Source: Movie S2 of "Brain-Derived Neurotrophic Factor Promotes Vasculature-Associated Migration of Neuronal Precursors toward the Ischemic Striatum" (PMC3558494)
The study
The authors block the middle cerebral artery of adult C57BL/6 mice for 1 h to cause a stroke in the striatum, then film young neurons (neuroblasts) from the subventricular zone (SVZ) in brain slices and test what the secreted factor BDNF does to them.

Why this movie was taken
It tests the removal of free BDNF. GFP-encoding virus injected into the SVZ 3 to 7 days before the stroke labels SVZ-derived cells (green). An acute 250 µm sagittal slice, cut 2 to 3 weeks after the stroke, is filmed in the injured striatum by wide-field microscopy, with a z-stack every 30 s. The first hour is in plain artificial cerebrospinal fluid; TrkB-Fc (1 µg/ml), which binds extracellular BDNF, is in the bath from 60 to 120 min, and a label appears in the frame. Coloured lines are computed cell tracks, blue at the start and white at the end. The white sphere is not explained. Single panel; printed clock 0 to 1:59:30; scale bar 7 µm.

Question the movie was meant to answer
How do the labelled cells move before and during TrkB-Fc, and is there any difference between the two hours?

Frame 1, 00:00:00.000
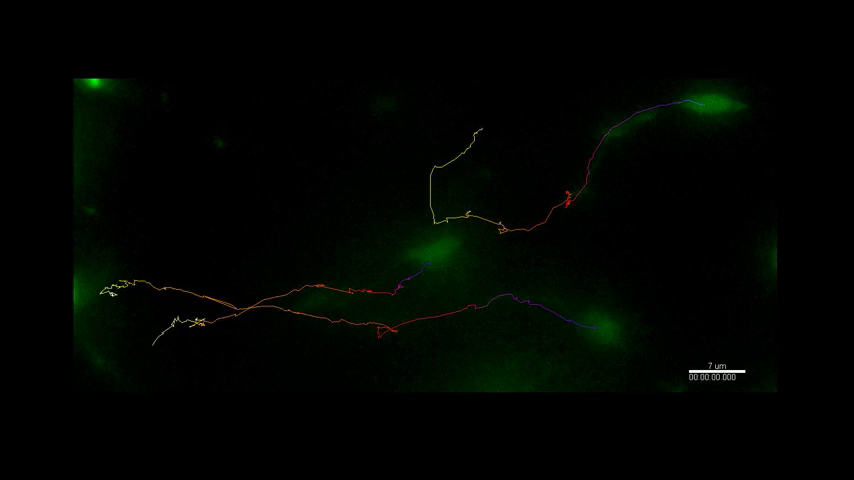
The GFP-bearing cells are SVZ-derived, and the elongated ones are most likely neuroblasts that left their normal route to the olfactory bulb and entered the injured striatum. Such cells usually move in steps: a leading process explores and anchors, the microtubule cage and actomyosin pull the nucleus forward, and the cell then pauses. In other work they often follow blood vessels and astrocytes, neither of which is labelled here. BDNF, which vessels and reactive astrocytes can supply, may act on them through TrkB or p75NTR. TrkB-Fc will act as a decoy that mops up free BDNF, so any change in stepping or pausing after 60 min would test whether that supply matters, with each cell as its own control.

Now, in plain fluid, the upper cell looks ready to migrate: its soma is a tapered spindle, and a faint process runs from it along the path it will later take. The central cell is also elongated but blurred by depth, and the third is rounder, with no clear process, perhaps between steps. The tracks are drawn in full already, so they forecast travel of tens of micrometres with tangled stops, some crowded toward the later ends. No movement has yet been seen.

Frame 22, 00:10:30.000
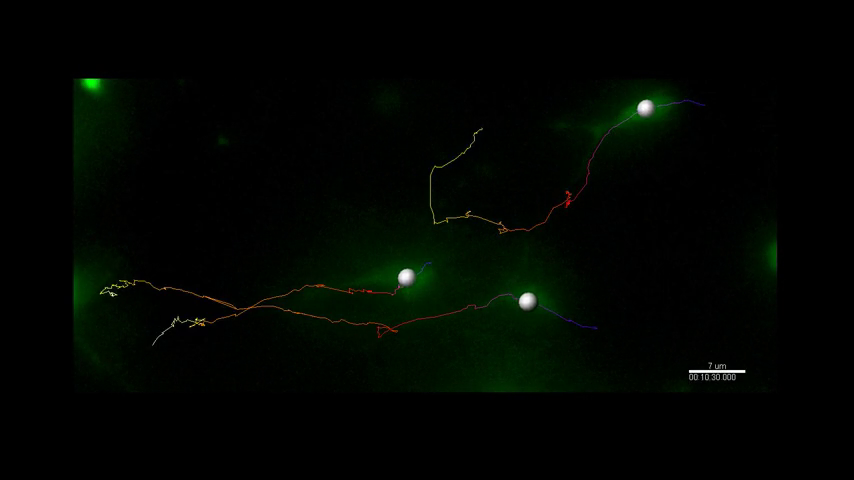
All three neuroblasts are now migrating in plain fluid, in bursts rather than at a steady glide, the stepping pattern expected before any BDNF is removed. Over 10.5 min the third cell advances about 9 µm, the upper about 7 µm and the central about 3 µm, taking the spheres as computed cell positions. The third cell covers only about 2 µm in the first 5 min; it then stretches along its path and surges, so its earlier rounder shape was probably a pause between steps.

The upper cell's leading process widens and appears to fork ahead of the soma, which creeps, then jumps about 3 µm in the last 1.5 min. This fits cytoplasm and centrosome moving into a swelling before actomyosin drives the nucleus after them, but neither nucleus nor motors are labelled. One faint branch points off the later path, so the cell is probably sampling directions. The central cell pauses after its short step.

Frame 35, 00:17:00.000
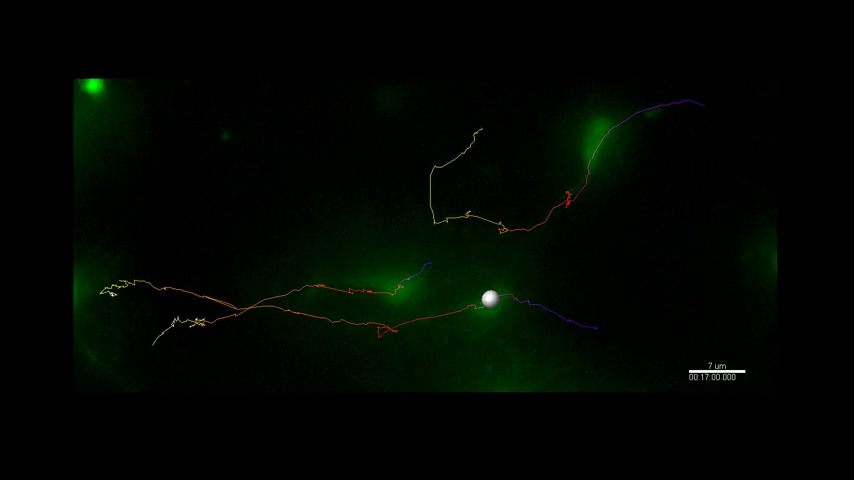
The upper neuroblast settles its choice of direction and makes its turn, still in plain fluid. Its off-path branch fades by about 13 min, while GFP extends along the other route and the soma follows, about 7 µm in 6.5 min. Speed peaks near 2 µm/min at about 13 min, as the soma enters the bend, then eases to about 1 µm/min. This strengthens the idea of sampling: one branch is probably retracted and the other stabilised, perhaps by better adhesion or local cues, though the lost branch could have left focus. By 17 min the whole cell body has reoriented, leaving a small GFP-positive remnant behind, probably its trailing process.

The third cell creeps about 2.5 µm until 16 min, then jumps about 2 µm in a minute, another pause-and-step cycle. The central cell, still extended forward, moves only 1–2 µm. Two cells lose their spheres but their GFP persists, so only the tracking lapsed. Neighbours step out of phase, suggesting that each cell times its own steps.

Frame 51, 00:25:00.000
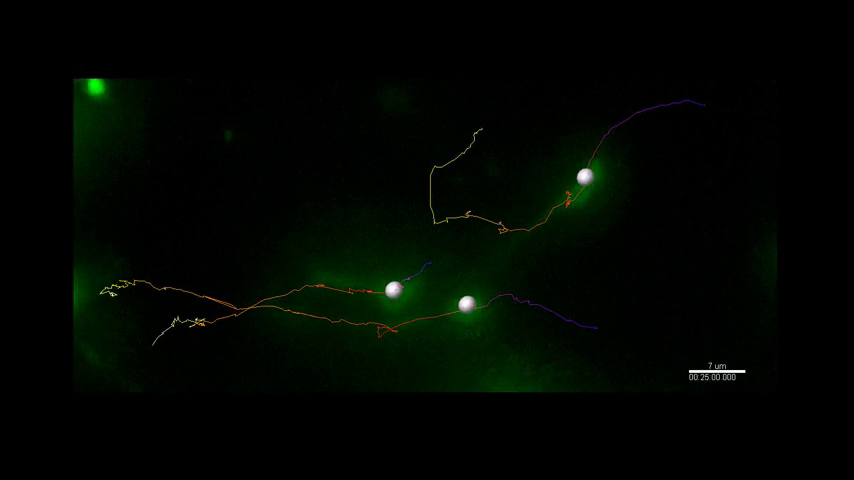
The upper neuroblast, its turn complete, goes through another cycle of reaching ahead and then drawing its body forward, still in plain fluid. The soma moves only about 1 µm until 19.5 min. It then stretches, and by 22.5 min a thin GFP-filled leading process reaches roughly 10 µm beyond it, close to the later path, as the soma shifts about 2–3 µm. By 25 min the process is fainter and GFP has gathered just ahead of the tracked position, near the coming tangle of track. Cytoplasm is probably flowing into a new swelling before the nucleus follows, although a change in focus could add to this.

The third cell creeps about 3 µm in 8 min without a clear jump, slower than its earlier surge. The central soma moves 1 µm or less while its front stays extended, so a long leading process alone does not ensure a step. Slow spells like these occur with BDNF undisturbed, so a pause after 60 min cannot by itself be credited to TrkB-Fc.

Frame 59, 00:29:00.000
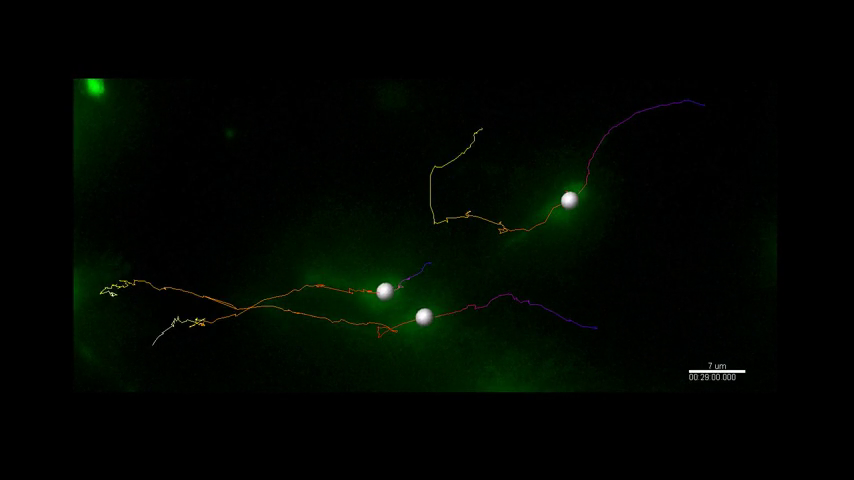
The third neuroblast breaks its slow spell with its fastest run so far, still in plain fluid. It creeps less than 1 µm until 27 min; GFP then stretches ahead of its tracked position and the body follows, almost 5 µm by 28.5–29 min at about 2–3 µm/min. Such an abrupt start suggests that contractile force built up and then released the soma, rather than a gradual rise in motility, though actomyosin is not labelled. The run brings it within about 6 µm of the central cell, which advances only about 1 µm. Their blurred GFP overlaps, so contact cannot be judged.

The upper soma moves about 3.5 µm in smaller steps into the area where GFP had gathered ahead of it, which strengthens the idea that cytoplasm leads and the soma follows. It then halts at its tangle of track while a tapered, GFP-filled process becomes clear ahead, reaching nearly 10 µm, so it is probably preparing its next step.

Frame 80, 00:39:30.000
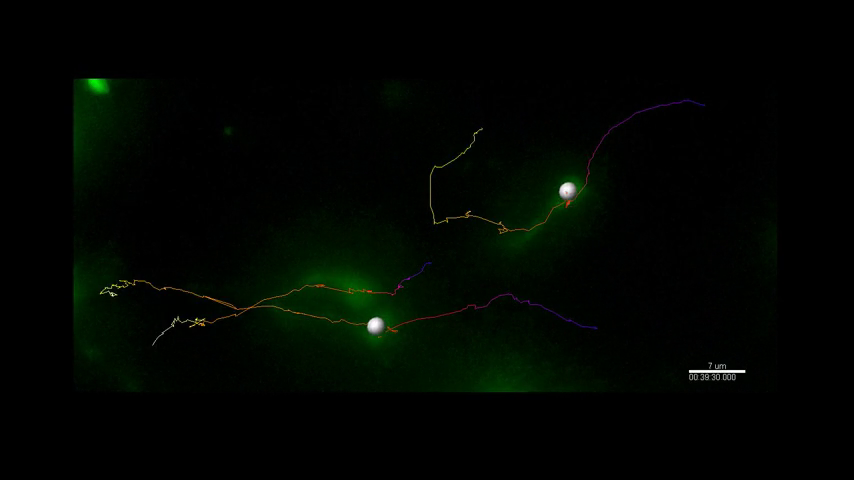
The third neuroblast carries its run on for several minutes and then stalls for the rest of the interval, still with BDNF undisturbed. It advances about 4 µm by 31 min and nearly 2 µm more by 32.5 min without an intervening stop, so the run that began at 27 min covers roughly 11 µm in all. Its soma then makes a small sideways loop of about 1 µm. It stalls roughly 5 µm beside the central cell; contact or competition for a substrate could explain this, but so could an ordinary pause.

The upper soma pauses for about 10 min, shifting only around 1 µm back and forth. By 38 min, though, GFP has gathered in its leading process 7–8 µm ahead, so cytoplasm is probably moving forward while the nucleus waits. The expected step has not yet come.

The central soma creeps about 3 µm, mostly before 33 min, behind its still-extended front. Pauses of 7–10 min are therefore part of the baseline against which TrkB-Fc must be judged.

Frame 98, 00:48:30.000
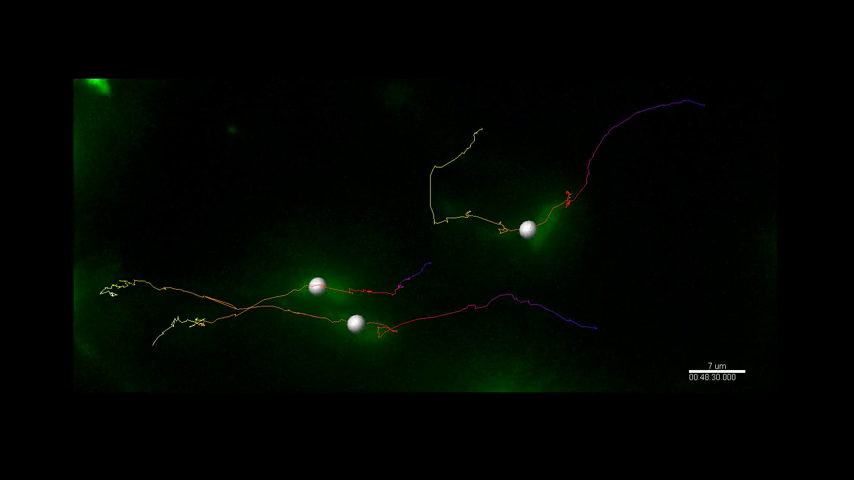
The upper neuroblast ends its long wait with the step its GFP-filled leading process had forecast, still in plain fluid. Its soma barely shifts until 45.5 min and creeps about 1 µm by 47 min; its tracked position then jumps about 5 µm in 1.5 min, into the region where cytoplasm had gathered. Some GFP still trails behind, so part of the jump may be the tracker shifting along a long cell, but the order supports cytoplasm leading and the nucleus being pulled after it. A faint process already appears farther along its route.

The central neuroblast also steps: between 44 and 48.5 min its rear GFP mass closes on its extended front, advancing about 4 µm by tracking. Its process had probably anchored before the pull came.

The third cell briefly backs up: its tracked position slips about 2.5 µm by 42.5 min and its GFP retreats more than 1.5 µm with it, then both recover and tracking shows a net gain of about 2.5 µm. The soma has probably lost its forward hold for a moment. All three thus resume moving after long pauses without any change in BDNF.

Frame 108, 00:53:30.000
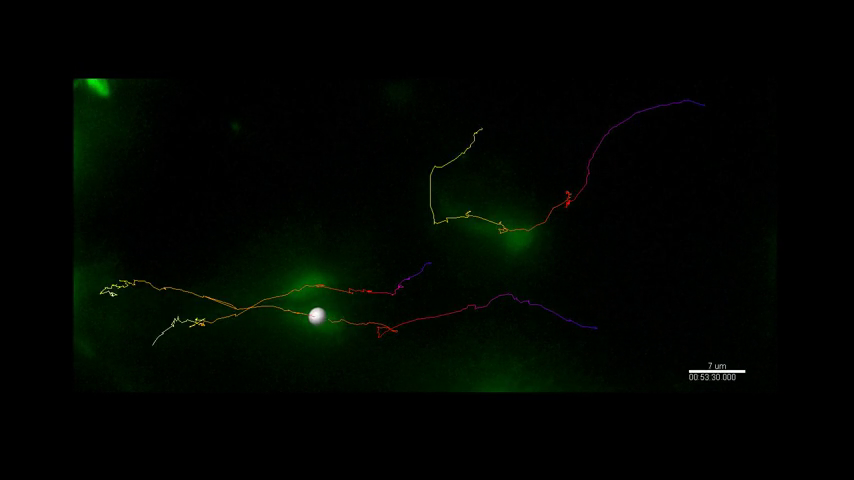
The upper neuroblast now brings its rear up to its front, completing the step begun before 48.5 min, still in plain fluid. GFP that trailed along the old path draws in, and by 53.5 min it forms a compact body at the bend, about 2–3 µm farther on. A faint process points ahead along the next stretch of route. This fits the soma being hauled into the space the leading cytoplasm had opened, and it supports the earlier caution that the tracker had run ahead of the cell body: the sphere gains another 3 µm by 52 min, staying in front of the brightest GFP.

The third cell takes two short steps, about 2 µm in the first minute and over 2 µm in the last 1.5 min, with near-rest between. It draws level with the central cell, which shows little net advance and mainly rounds up. Being close to a neighbour therefore does not stop the third cell, although contact remains unresolved. Tracking lapses in two cells, but their GFP persists.

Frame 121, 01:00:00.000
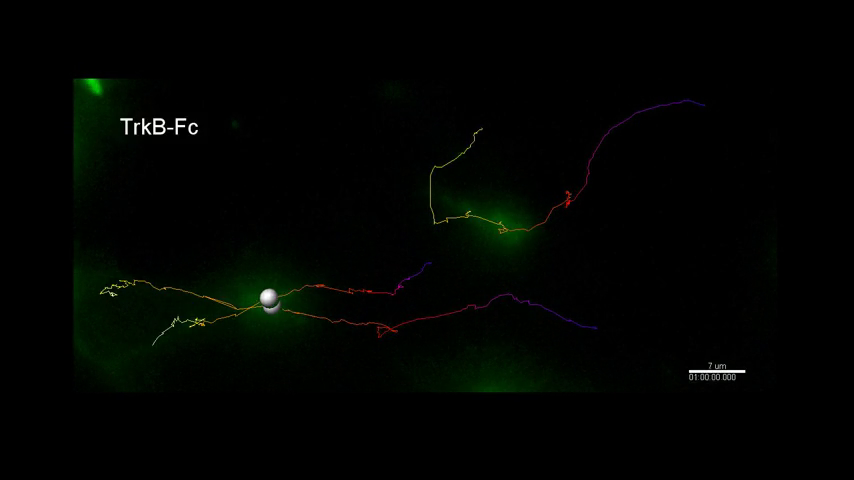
The central and third neuroblasts close the baseline hour by advancing together and converging, still with BDNF undisturbed. The third cell moves about 2 µm in the first minute, slows, and gains over 1 µm in the last, roughly 5–6 µm in all. The central cell, which had rounded up, resumes: its GFP shifts a similar distance, including about 2 µm in the final minute. Their tracked positions close from roughly 4 µm to little over 1 µm apart and their GFP merges. They may share a substrate such as a vessel, or touch each other, but they could also lie at different depths. Identities may be harder to keep where their tracks cross just ahead.

The upper soma shifts only about 1 µm, while a thin process stays extended beyond it, probably between steps.

TrkB-Fc is only now marked as present, so these movements predate any effect. The second hour therefore starts with two cells moving and one pausing.

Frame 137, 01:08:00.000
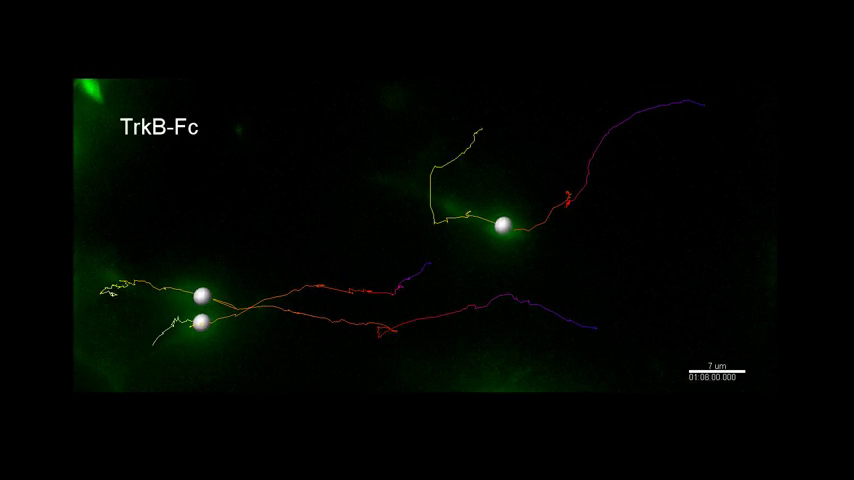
The lower pair keeps migrating with TrkB-Fc in the bath, so removing free BDNF brings no immediate arrest. Together the central and third cells advance about 8–9 µm in 8 min, within their baseline range. Their merged GFP moves most between about 64 and 66.5 min, and both tracked positions then nearly halt until 68 min, another step and pause. Before the bodies part, thin GFP-filled processes already reach ahead along two diverging lines, one roughly 10 µm long by 65 min. Each cell has probably extended its own leading process, although one strand could belong to another labelled cell. By tracking the somata cross and part to about 3 µm, which fits separate substrates or different depths. However, their GFP stays merged and the spheres lapse at the crossing, so their identities could have been swapped.

The upper soma stays within about 1 µm, but its leading process lengthens to roughly 17 µm and GFP gathers about 7 µm ahead, as before its earlier steps. Outgrowth therefore persists while the soma waits, and the tip overshoots the later path, probably sampling. TrkB-Fc must still diffuse into the slice, and bound BDNF or existing signalling may persist, so this is too early to judge.

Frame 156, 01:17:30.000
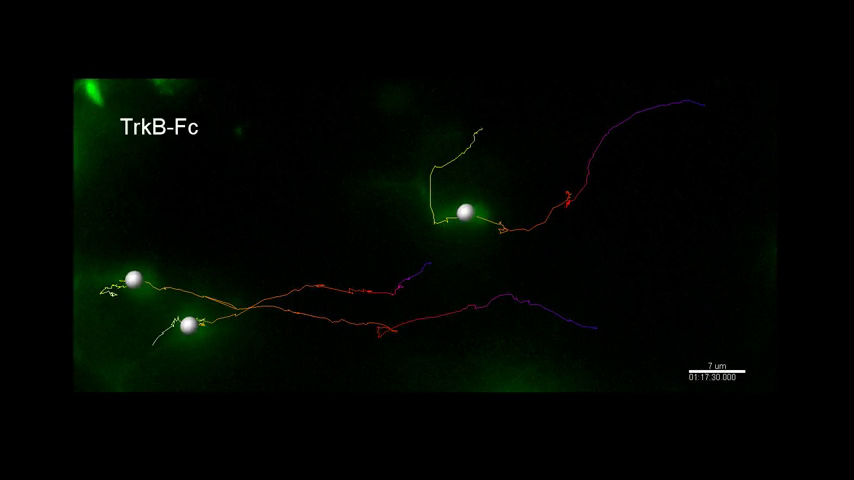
The neuroblasts still complete full reach-and-step cycles 8–17 min into TrkB-Fc, so the stepping machinery does not depend from minute to minute on fresh BDNF, provided the decoy has penetrated the slice. The upper cell's leading process forks: by about 69–70 min a second, broader branch arcs away from the straight one, and both are still extended at 77.5 min, so the cell is probably sampling two directions. Its soma waits until about 72 min, then moves about 4 µm by 73.5 min, into the region where GFP had gathered, and rests behind the fork.

The lower pair separates. One cell moves almost 9 µm, with bursts of nearly 3 µm by 69.5 min and 2 µm between 73 and 74.5 min. Its GFP first stretches forward, then condenses near the new position, so cytoplasm probably again leads the soma. The other nearly stalls until 74.5 min, gaining only about 1.5 µm in all. The merged GFP resolves into two bodies, supporting separate cells sharing only part of a route, though which is which remains uncertain. Because this stall is no longer than baseline pauses, it cannot be credited to TrkB-Fc.

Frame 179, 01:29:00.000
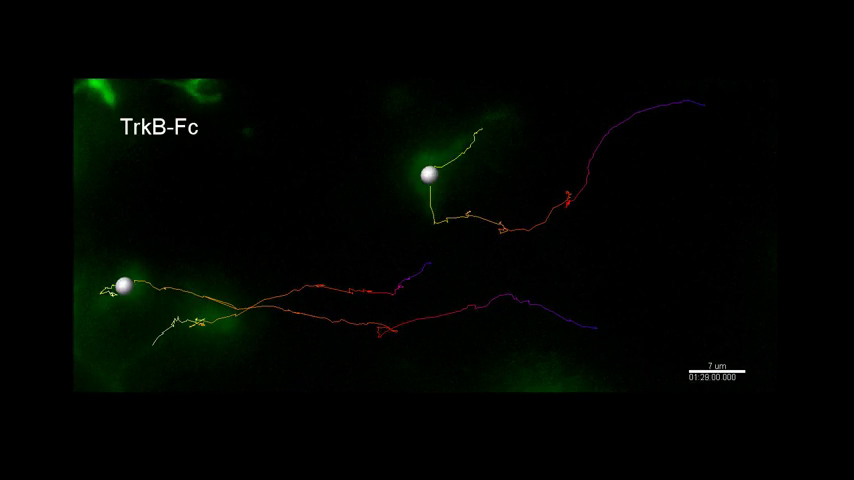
The upper neuroblast makes another sharp turn under TrkB-Fc, again choosing a branch before moving its soma, so steering and strong forward pulling both persist as exposure nears 30 min. The straight branch of its fork fades between 79.5 and 81.5 min, while GFP fills the arcing one. The soma creeps about 4 µm by 85 min, then waits as this process rounds the bend and reaches roughly 18 µm ahead. After 87 min its tracked position jumps about 5–6 µm. The GFP leaves the old site and condenses around the new one, so the cell body really moved, probably by actomyosin pulling the nucleus toward an anchored process.

The lower pair is much quieter. The cell farther ahead gains only about 1.5 µm net. The one behind loses its sphere, but its GFP stretches forward until 85 min and then slides back about 2.5 µm by 88 min, as if the soma had lost its forward hold. Close to one place since about 68 min, it now slightly outlasts the longest baseline pauses, roughly 17–20 min. That could be an early effect of BDNF loss, a local obstacle or chance; the active upper cell argues against a uniform arrest.

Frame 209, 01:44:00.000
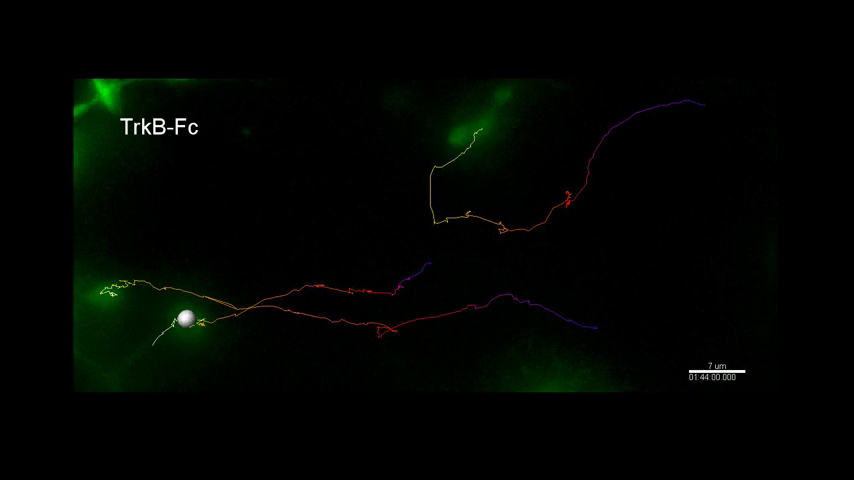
The neuroblasts now behave differently under the same TrkB-Fc exposure: one migrates well while the lower pair mostly idles. The upper cell follows its turn with about 8 µm of travel by 99 min, at 2–3 µm per 2.5 min until 96.5 min and then less than 1 µm. GFP draws in behind and forms a compact soma, which stays nearly still until 104 min. A second GFP-rich patch lies about 7 µm ahead in its leading process, so it is probably pausing before another step. Its track ends here, but the cell persists.

The farther-ahead cell of the pair creeps about 3 µm in the first 10 min, then barely moves. The one behind recovers its backslide by about 97 min, yet at 101.5 min it stands hardly beyond its 68-min position; it then advances about 1 µm by 104 min. A thin GFP-filled strand, visible for roughly 10 µm, now extends from it in a new direction, probably its leading process. Protrusion thus continues while the soma fails to follow. Its roughly 33 min of near-stall exceeds any baseline pause, but this restart shows it is not arrested. Losing free BDNF may lengthen pauses in some cells; local obstacles, uneven TrkB-Fc penetration or chance could do the same.

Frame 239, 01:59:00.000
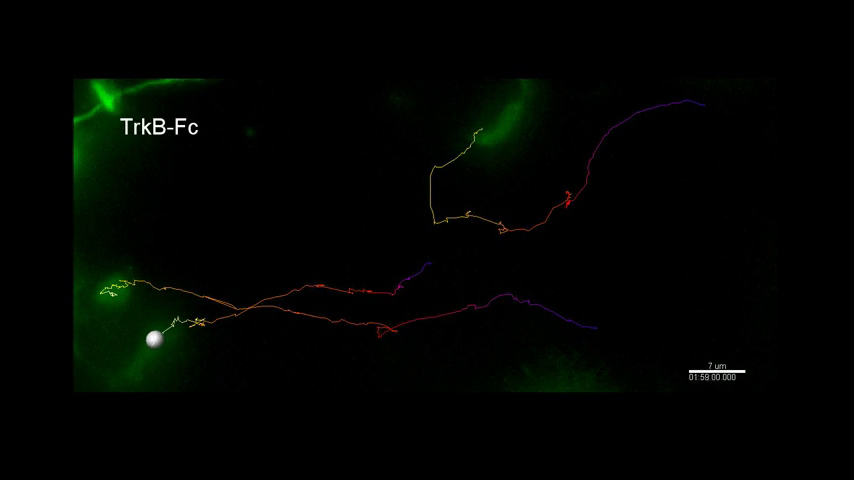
Two of the three neuroblasts still step and steer almost an hour into TrkB-Fc, so removing free BDNF does not abolish migration here. The cell behind in the lower pair extends its 104-min restart into nearly 5 µm of travel: it eases until 109 min, its GFP then spreads along the thin process it had kept extended, and by 119 min GFP has left the old site and lies partly ahead of the tracked position. Its long stall was thus reversible, and the process laid down during it set the direction of the step. Its partner stays within about 1 µm and rounds up.

The upper soma advances 2–3 µm, rounds up until 116.5 min, then stretches into a curved spindle, its GFP shifting about 2–3 µm along a heading now partly opposite to its original one.

By rough tally, the upper cell covers similar ground in both hours, while the lower pair covers clearly less in the second, almost all of the loss coming after about 75 min, with longer pauses. That fits BDNF helping to sustain stepping: in other work on rostral migratory stream slices, TrkB-Fc left neuroblasts moving but immobile for longer (PMC4324876). Yet three cells, uncertain identities and no untreated second hour leave local obstacles or slice decline possible.

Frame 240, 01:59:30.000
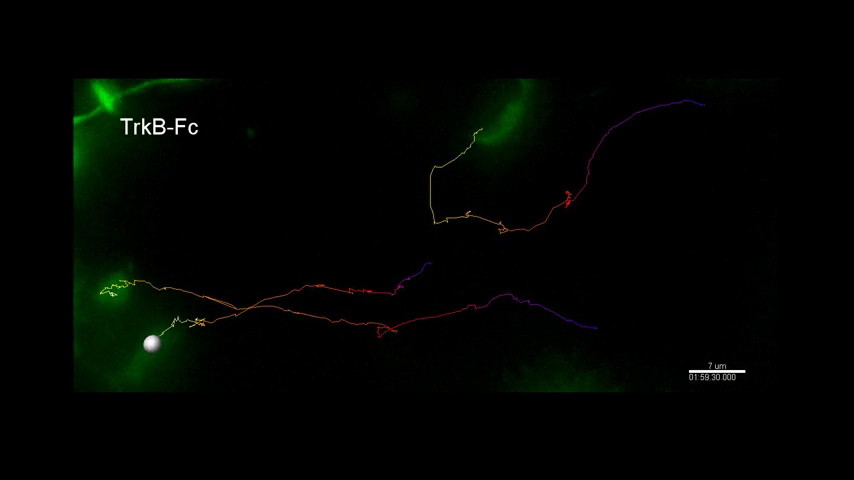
The trailing neuroblast of the lower pair is probably still moving at the end of nearly an hour in TrkB-Fc. Its tracked position advances about 0.7 µm, toward the GFP-filled part of the cell lying ahead; because tracked positions refresh only about once a minute, this is a rate of roughly 0.7 µm/min. It matches the earlier pattern of cytoplasm leading and the soma catching up. The GFP itself barely shifts, however, so part of this small advance may be the tracker settling along an elongated cell. Its partner stays rounded and the upper cell keeps its curved spindle; neither visibly moves, which means little over so short a time.

The comparison between the two hours therefore stands. Stepping, steering and restarting all survive removal of free BDNF from the bath, while the lower pair pauses longer and travels less. BDNF may help to sustain movement without being needed for each step, but these three cells cannot separate its loss from local obstacles or slice decline.

